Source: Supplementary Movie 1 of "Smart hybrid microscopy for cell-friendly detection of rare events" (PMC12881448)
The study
The authors build a microscope that watches living cells in phase-contrast, which needs no fluorescent label. A neural network scores the images live for a chosen event. When the score passes a threshold, the microscope adds fluorescence imaging, for at least a set minimum number of frames.

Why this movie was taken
It is a test of the network trained to find apparent contacts between mitochondria (tubular in phase-contrast) and spherical organelles, which the authors thought could be lipid droplets or lysosomes. The cells are COS-7 (African green monkey kidney), expressing the lipid droplet marker mEmerald-PLIN5. Left: phase-contrast (grey), with above-threshold network event score overlaid in orange. Right: lipid droplet marker fluorescence (magenta); the panel is black and labelled "inactive" when fluorescence is not being recorded. Widefield, 63x objective, 1 frame per second; printed clock 0 to 65 s. Scale bar 10 µm.

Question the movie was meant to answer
Where and when does the network report a contact, does this switch fluorescence on, and does the spherical organelle there carry the lipid droplet marker?

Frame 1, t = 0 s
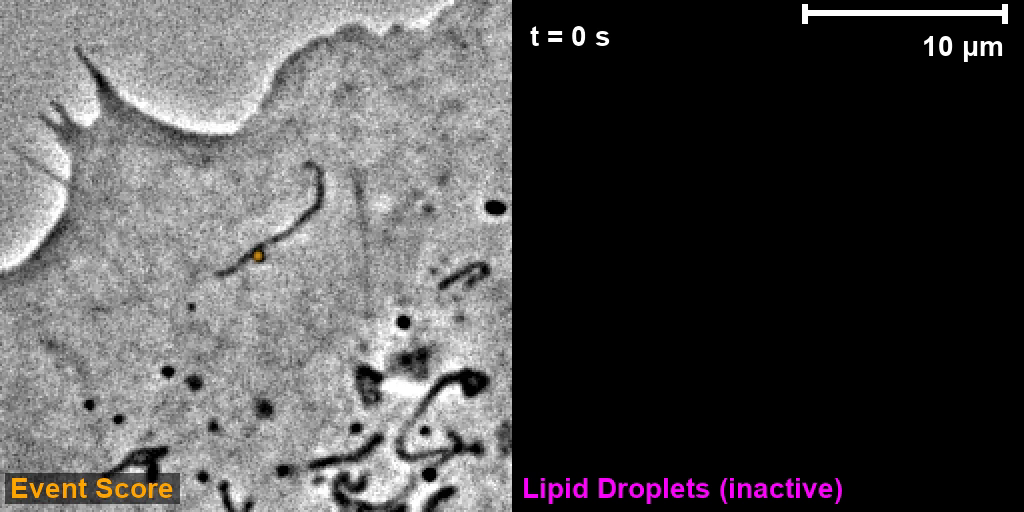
This is the thin edge of a COS-7 cell, flat enough for single organelles to stand out in phase-contrast by their optical density. Concave margins run between pointed, probably adherent, retraction-fibre-like tips. Mitochondria crowd the thicker cytoplasm toward the cell interior as dark, bent tubules, while one lies almost alone in the lamella, about 9 µm long along its curve and hooked at its outer end. Dense spheres, mostly under 1 µm, are scattered among them. They could be lipid droplets, which store neutral lipid under a phospholipid monolayer, or lysosomes, and phase-contrast alone cannot separate the two.

In other cells, droplets held against mitochondria can pass them fatty acids for oxidation (PMC13448150), and in mouse liver extra PLIN5 increases such contacts, depending on its phosphorylation (PMC13031124). Expressing mEmerald-PLIN5 therefore marks droplets but might also favour contacts.

The network already reports one apparent contact, where a small sphere abuts the isolated mitochondrion near its inner end. The two touch within the resolution of light, which does not prove a molecular tether; the sphere could simply be passing. Fluorescence is still inactive, so the empty marker panel says nothing about PLIN5. The test is whether this score switches fluorescence on, and whether that sphere then carries the marker.

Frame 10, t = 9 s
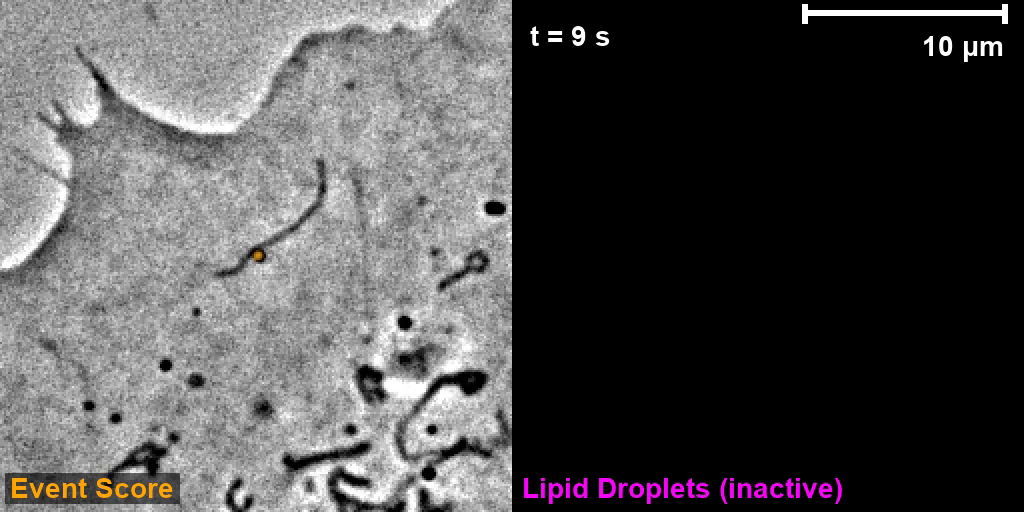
The flagged sphere and the isolated mitochondrion stay together for all 9 s, with the score in the same place, which argues against a quick fly-by. Meanwhile the mitochondrion's outer hook straightens within about 3 s, so the tubule is flexible there while its contact region hardly shifts. A tether could explain this, but so could two organelles that are each nearly stationary.

Elsewhere, a hairpin-shaped mitochondrion curls its end into a small loop, and a deeper one straightens and shifts until its end meets a sphere, without a score. Another sphere travels about 2 µm toward the tangled mitochondria, at roughly 0.2 µm/s, probably by motor-driven transport along microtubules. The network also briefly scores a sphere with no obvious mitochondrion beside it at 5-6 s, possibly a false positive.

Fluorescence remains inactive despite the persistent score. The frames do not show why, and the sphere's identity is still open.

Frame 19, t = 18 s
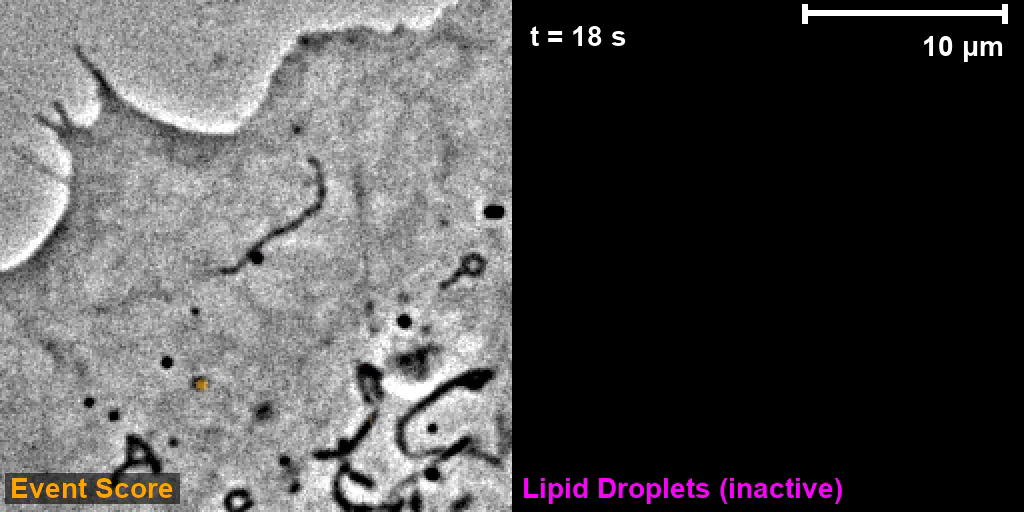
The sphere stays against the isolated mitochondrion for the full 18 s, while the tubule's outer end curls over again and then partly uncurls by 16 s. This repeated bending with a steady contact site still fits a tether, or two slow organelles. The score there grows to its strongest value so far at 17 s and is gone at 18 s although the two still touch, so its loss does not mean they separated.

Deeper in the cell, a rod-shaped mitochondrion meets a sphere at its tip by about 10-12 s. It then slides, tilts and bends toward a ring-shaped mitochondrion, leaving another sphere behind at its trailing end. Motor pulling along microtubules is a likely cause. The tips come close, but fusion is not shown. Only a faint score appears on the rod.

The network also scores a sphere without a clear mitochondrial partner from 12 to 18 s, perhaps a false positive or a poorly visible tubule. Single-frame scores fall on a larger sphere at 13 s and on the ring at 16 s. Fluorescence remains inactive, so PLIN5 is untested.

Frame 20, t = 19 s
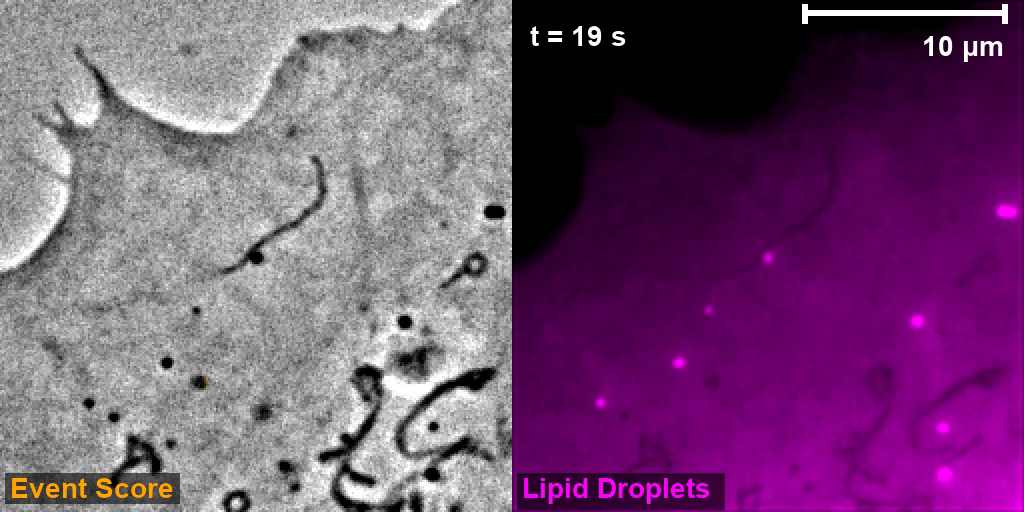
Fluorescence switches on at 19 s, and the cell's dense spheres prove to be at least two populations. The sphere against the isolated mitochondrion carries mEmerald-PLIN5, so it is most likely a lipid droplet and that apparent contact is mitochondrion-droplet. Marker overlap still does not prove a tether or fatty-acid transfer.

Several other spheres are also PLIN5-positive, including the one inside the hairpin mitochondrion's curve. Similar-looking spheres nearby lack signal; they may be lysosomes or droplets with little PLIN5. The sphere scored at 18 s is one of these, appearing as a faint shadow, so that score does not mark a PLIN5-positive contact. This contact is the likely trigger: its score peaked at 17 s, above every earlier score, and in other recordings of this study fluorescence likewise starts 1-3 s after the central contact's score peaks. The frames do not label the trigger, so this is an inference.

PLIN5 also fills the cytosol, as expected if overexpressed protein exceeds droplet surface. Mitochondria exclude this pool and appear as dark silhouettes. The diffuse signal rises toward the interior, probably because the cell is thicker there. The rod and ring mitochondria now nearly touch or overlap, without proof of fusion.

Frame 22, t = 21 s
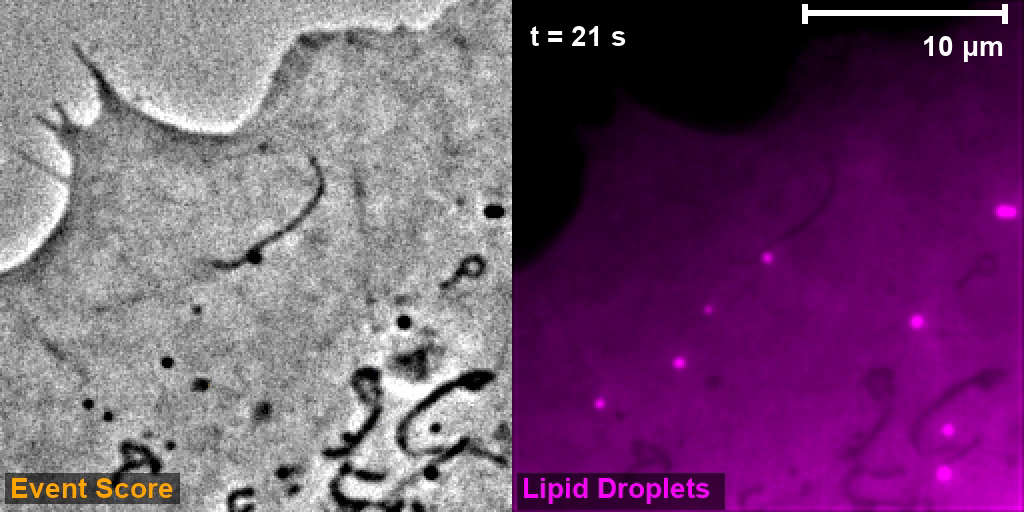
The isolated mitochondrion keeps bending around a nearly fixed PLIN5-positive droplet. Its outer kinks relax into a smooth arc, while the short inner end beyond the droplet swings by about half a micrometre. The droplet barely moves, so both arms of the tubule flex around the contact site. This modestly favours attachment, although a droplet held in place by cytoskeleton beside a flexing mitochondrion would look similar.

The rod and ring mitochondria now look like one tadpole shape that shifts slightly as a unit, which fits fusion or close apposition. Deeper in the cell, another ring opens into a C by 20-21 s, so it was probably a curled tubule with touching ends rather than a sealed ring.

Faint scores on two spheres at 20 s, neither PLIN5-positive nor next to an obvious mitochondrion, are gone by 21 s. Fluorescence nevertheless continues, as expected from the minimum recording period, and the same spheres remain marked, supporting stable droplet identities.

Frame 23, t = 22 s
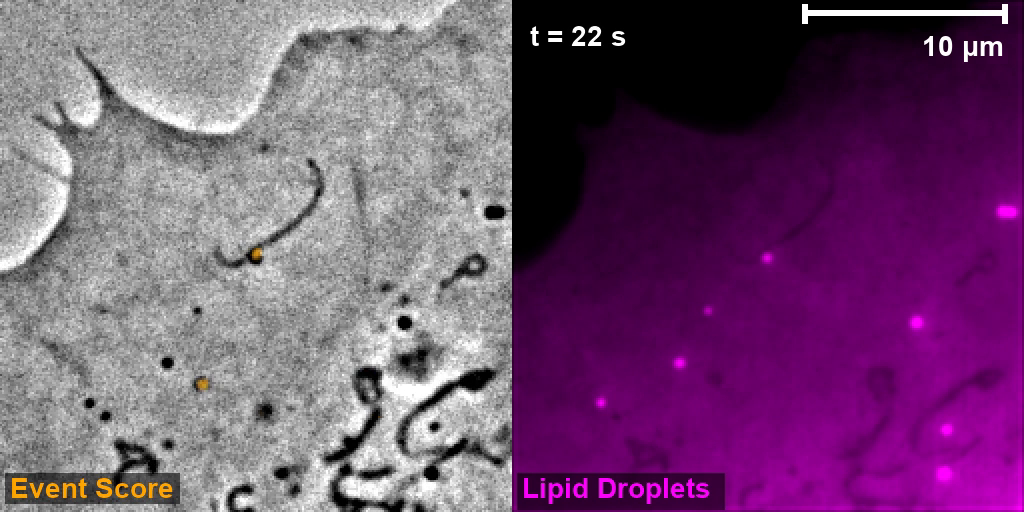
The isolated mitochondrion's short inner end curls up within this second, its tip swinging roughly 0.8 µm, while the PLIN5-positive droplet at the bend stays put. The longer outer arm keeps nearly the same arc, so this movement is local to the free end beyond the droplet. That again fits a contact site acting as a pivot, perhaps with motors or moving cytoskeleton pushing the tip, but it does not prove a tether.

The network scores this contact again, now with the marker recorded at the same time, so this detection coincides with a likely mitochondrion-droplet contact. An equally clear score falls on a sphere with no visible mitochondrial partner. That sphere excludes cytosolic PLIN5 and appears as a faint shadow, which suggests a lysosome or other vesicle and a probable false positive.

The ring and rod mitochondria now show a narrow pale gap between them, which weakens the earlier reading of fusion and favours close apposition.

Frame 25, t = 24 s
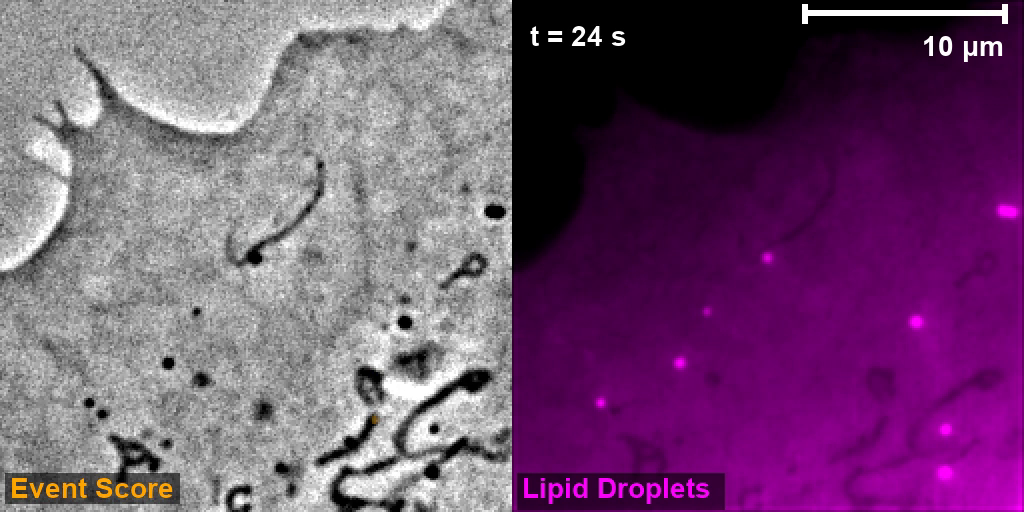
The rod mitochondrion slides back from the ring by a few tenths of a micrometre while the ring stays put, leaving a clear gap by 24 s. The earlier tadpole shape was therefore most likely close apposition, without lasting fusion. The network scores the rod's near tip at 23 s and weakly at 24 s, but no PLIN5-positive spot lies there. Two mitochondrial ends close together may have resembled a tubule meeting a sphere, making this a probable false positive. A blurred, PLIN5-negative sphere without a visible mitochondrial partner is also scored, at 23 s only.

The isolated mitochondrion's short inner end folds further, from a shallow curve into a steep hook beside the PLIN5-positive droplet, while its outer tip straightens. The droplet stays at the bend, so the pivot persists. Its score lasts through 23 s and disappears at 24 s without visible separation, so score duration underestimates how long the two organelles remain apposed.

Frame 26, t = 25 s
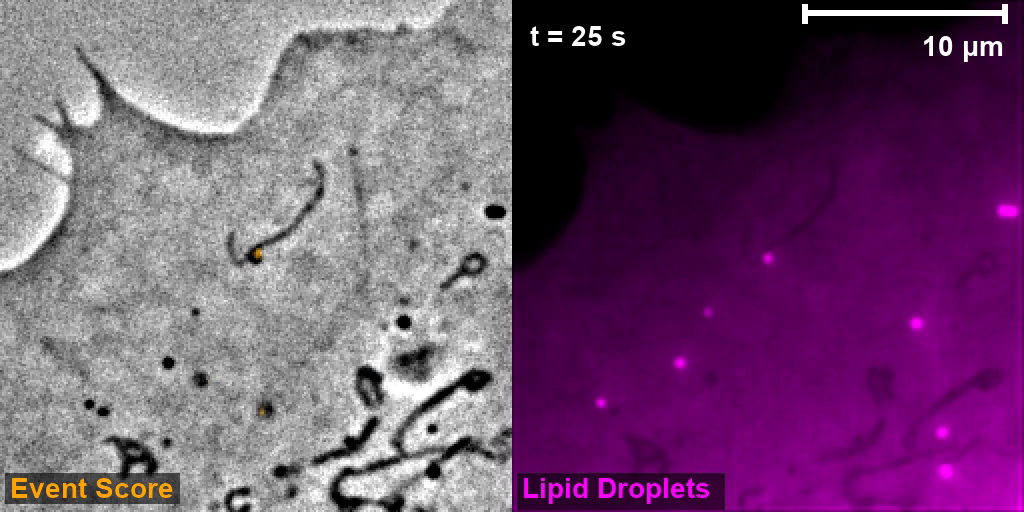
The isolated mitochondrion stays against its PLIN5-positive droplet, and the network scores that contact again after a one-second gap. The two look equally close in both frames, so the score is fluctuating around its cutoff while the apposition persists. The short inner end keeps its steep hook, and its dark silhouette in cytosolic PLIN5 is now easier to see. The outer tip begins to bend again, while the droplet hardly moves.

The blurred sphere scored at 23 s is weakly scored again, still without a PLIN5 spot or visible mitochondrial partner. Such repetition suggests that its appearance itself confuses the network, although a mitochondrion too faint to see remains possible.

The rod mitochondrion stays separated from the ring and loses its score, further supporting brief apposition without lasting fusion. Nearby in the lamella, a faint straight filament sharpens and shows a dark dot at its outer end. It may be a thin tubule extending or coming into focus; its identity is unclear, and it carries no PLIN5 spot.

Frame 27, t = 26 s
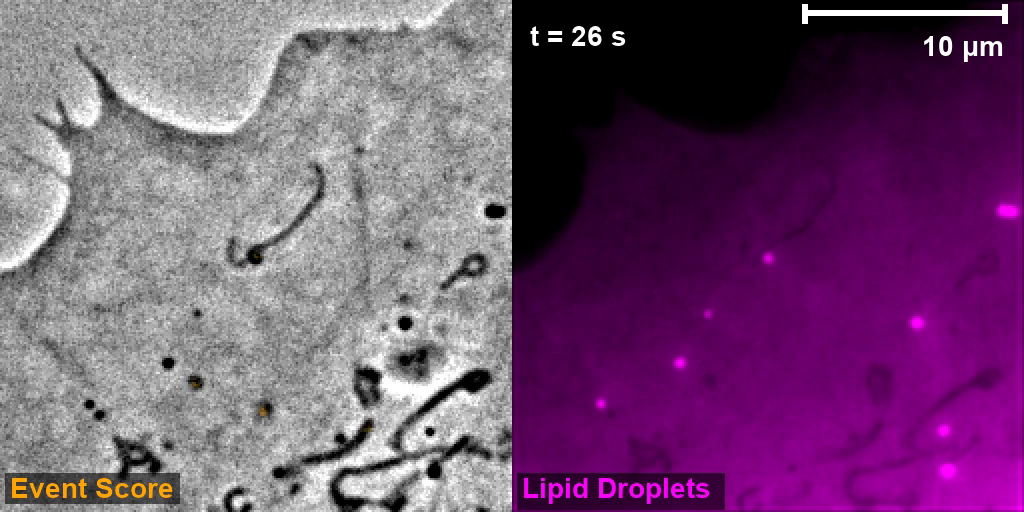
The rod mitochondrion slides further from the ring, moving back along its own axis by roughly half a micrometre. Its trailing end closes most of the gap to the sphere it left behind earlier, while the ring stays nearly in place. A small sphere that formed a bump on the rod's side at 25 s now sits just off it, so their contact was brief, or only an overlap in projection. Neither sphere carries a PLIN5 spot. The faint new score instead lies on the rod's leading tip, again without PLIN5, probably another false positive.

The isolated mitochondrion rounds its inner hook into a U and curls its outer tip, still pivoting at the PLIN5-positive droplet. The score there weakens without separation. Two PLIN5-negative spheres without visible mitochondrial partners are scored together: the blurred one, and again the one that casts a shadow in cytosolic PLIN5, after shifting about 0.3 µm. This strengthens the view that the network confuses such spheres with contacts.

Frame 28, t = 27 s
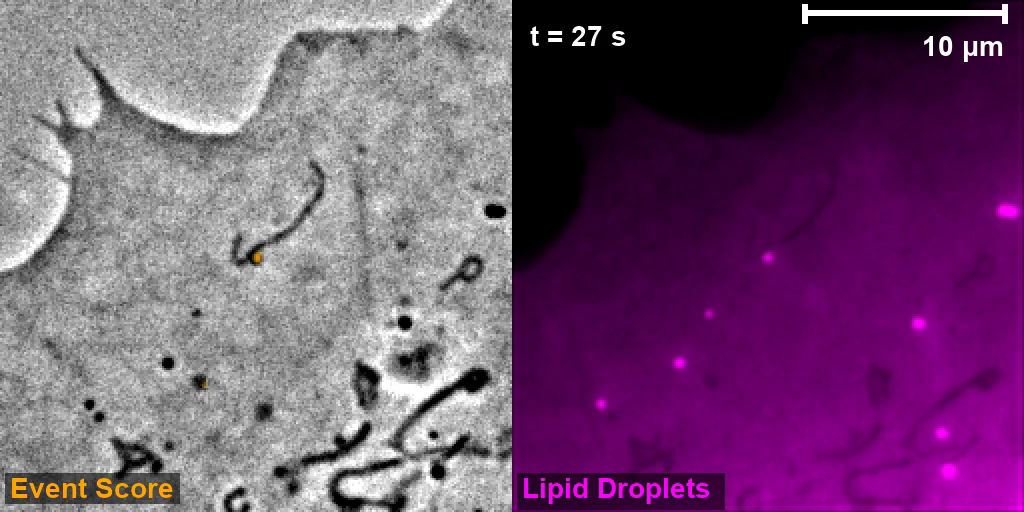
The isolated mitochondrion tightens its inner fold from a rounded U into a sharp V in one second, its free tip moving only about 0.2 µm, while the PLIN5-positive droplet stays at the base of the fold. The outer arm now runs along the droplet's flank. The network's score rises from faint to strong here, perhaps because tubule and sphere are easier to tell apart. The organelles themselves are no closer, so a stronger score need not mean a stronger contact.

The rod mitochondrion eases back slightly and its small side sphere touches it again as a bump. My earlier reading of a brief contact now looks too simple: the two hover at touching distance, unscored and without a PLIN5 spot. The ring narrows into a teardrop, so it is deforming or tilting in place.

Scores vanish from the rod's tip and from the blurred PLIN5-negative sphere, which has not left, while the shadow-like sphere, shifted about 0.2 µm, keeps a weak one. This again suggests that those detections were false positives.

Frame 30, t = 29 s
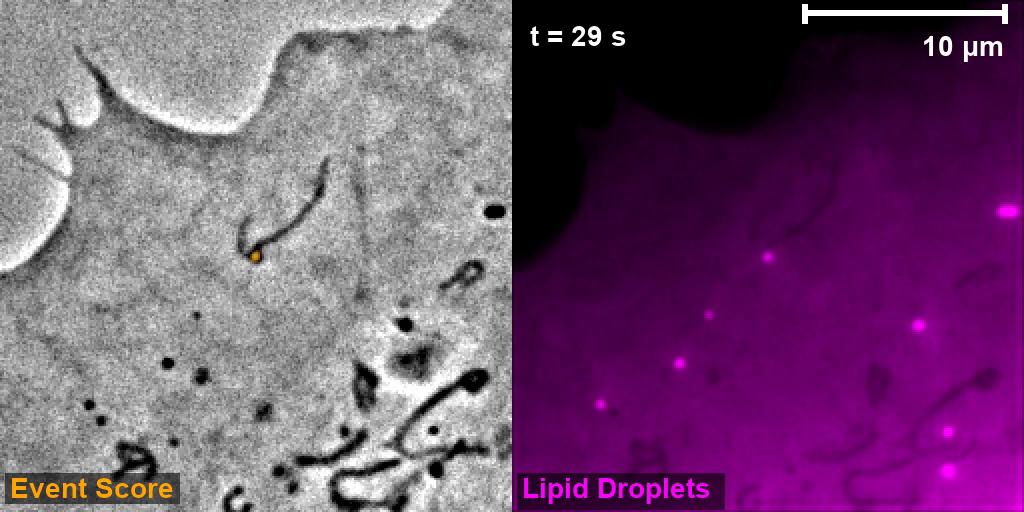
The isolated mitochondrion unfolds its inner end, with the tip swinging outward by about 1 µm, mostly in the first second. The fold itself moves roughly half a micrometre, so it now sits right beside the PLIN5-positive droplet. The outer tip straightens a second later, so the two ends move out of step. The droplet barely shifts, which still fits a flexible tubule held near it, although a droplet anchored by cytoskeleton would look the same.

The network keeps a strong score here throughout. Its score on the shadow-like, PLIN5-negative sphere disappears by 28 s although that sphere remains, leaving only the likely mitochondrion-droplet contact flagged.

The rod mitochondrion slides back again by a few tenths of a micrometre. Its PLIN5-negative side sphere stays with it at 28 s, then separates by 29 s, so their association is loose. Nearby, the curled mitochondrion's round loop narrows within the last second, probably by tilting or by its sides drawing together.

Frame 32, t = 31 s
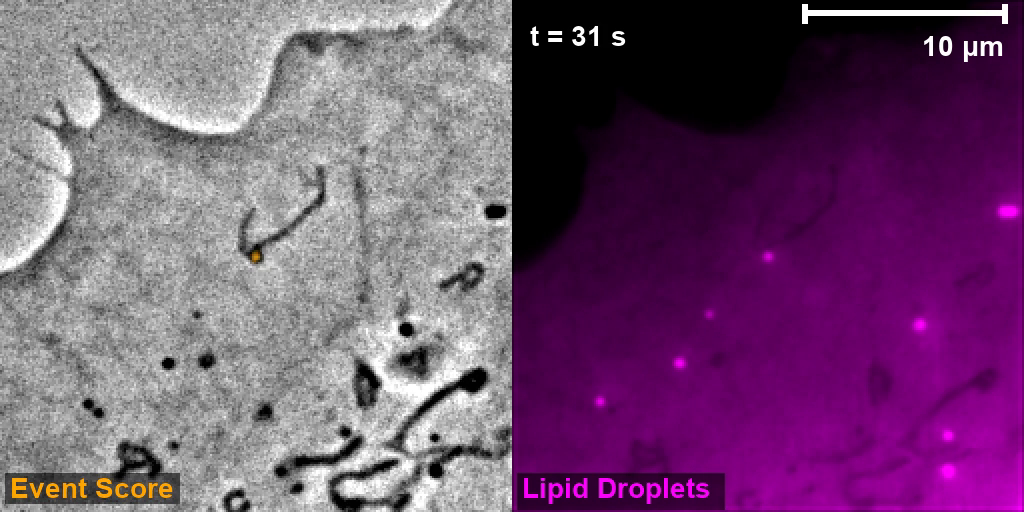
The isolated mitochondrion stays folded beside its PLIN5-positive droplet while both free ends keep bending: the inner end settles into an arc by 30 s, and the outer tip kinks and starts to fold back at 31 s. The droplet hardly moves and its score stays strong, so the apposition has now lasted the whole movie.

One PLIN5-negative sphere jumps about 0.7-0.8 µm toward the cell edge between 30 and 31 s, after staying still for a second, and its shadow in cytosolic PLIN5 moves with it. A neighbouring PLIN5-positive droplet stays put. Such a step suggests motor transport along a microtubule and fits a lysosome, without proving either.

The rod mitochondrion's trailing end closes the remaining gap to the sphere it left earlier. This apparent contact goes unscored and carries no PLIN5 spot. The network may have missed it, or the overlap may be only in projection.

The faint lamellar filament sharpens along its length, still unidentified.

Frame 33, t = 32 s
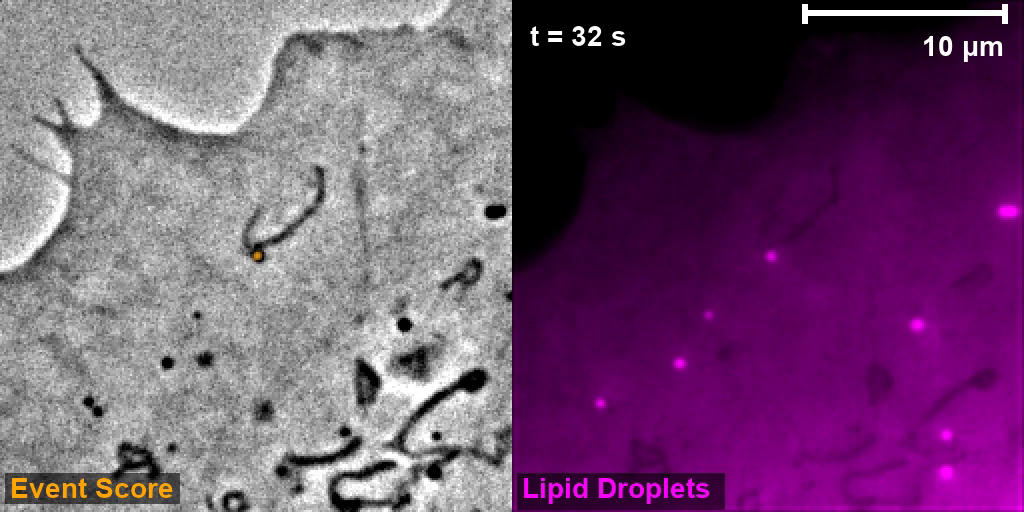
The isolated mitochondrion releases the kink in its outer tip within one second and relaxes into a smooth arc, so that fold was a brief bend in a flexible tubule. Its fold and the PLIN5-positive droplet beside it both shift by about 0.1-0.15 µm in the same direction, while other droplets stay still or move slightly the other way. Moving together favours attachment more than a fixed droplet would, but the step is small and shared cytoskeletal or cytoplasmic motion could also explain it. The strong score follows the pair and remains the only one.

The rod mitochondrion stays against the sphere at its trailing end, still unscored. Deeper in the cell, a mitochondrial tubule bends into a sharper V, while its neighbours mostly hold position, so this movement is local. A PLIN5-negative sphere away from the mitochondria loses its sharp outline, probably by drifting out of focus in depth. Its identity remains unresolved.

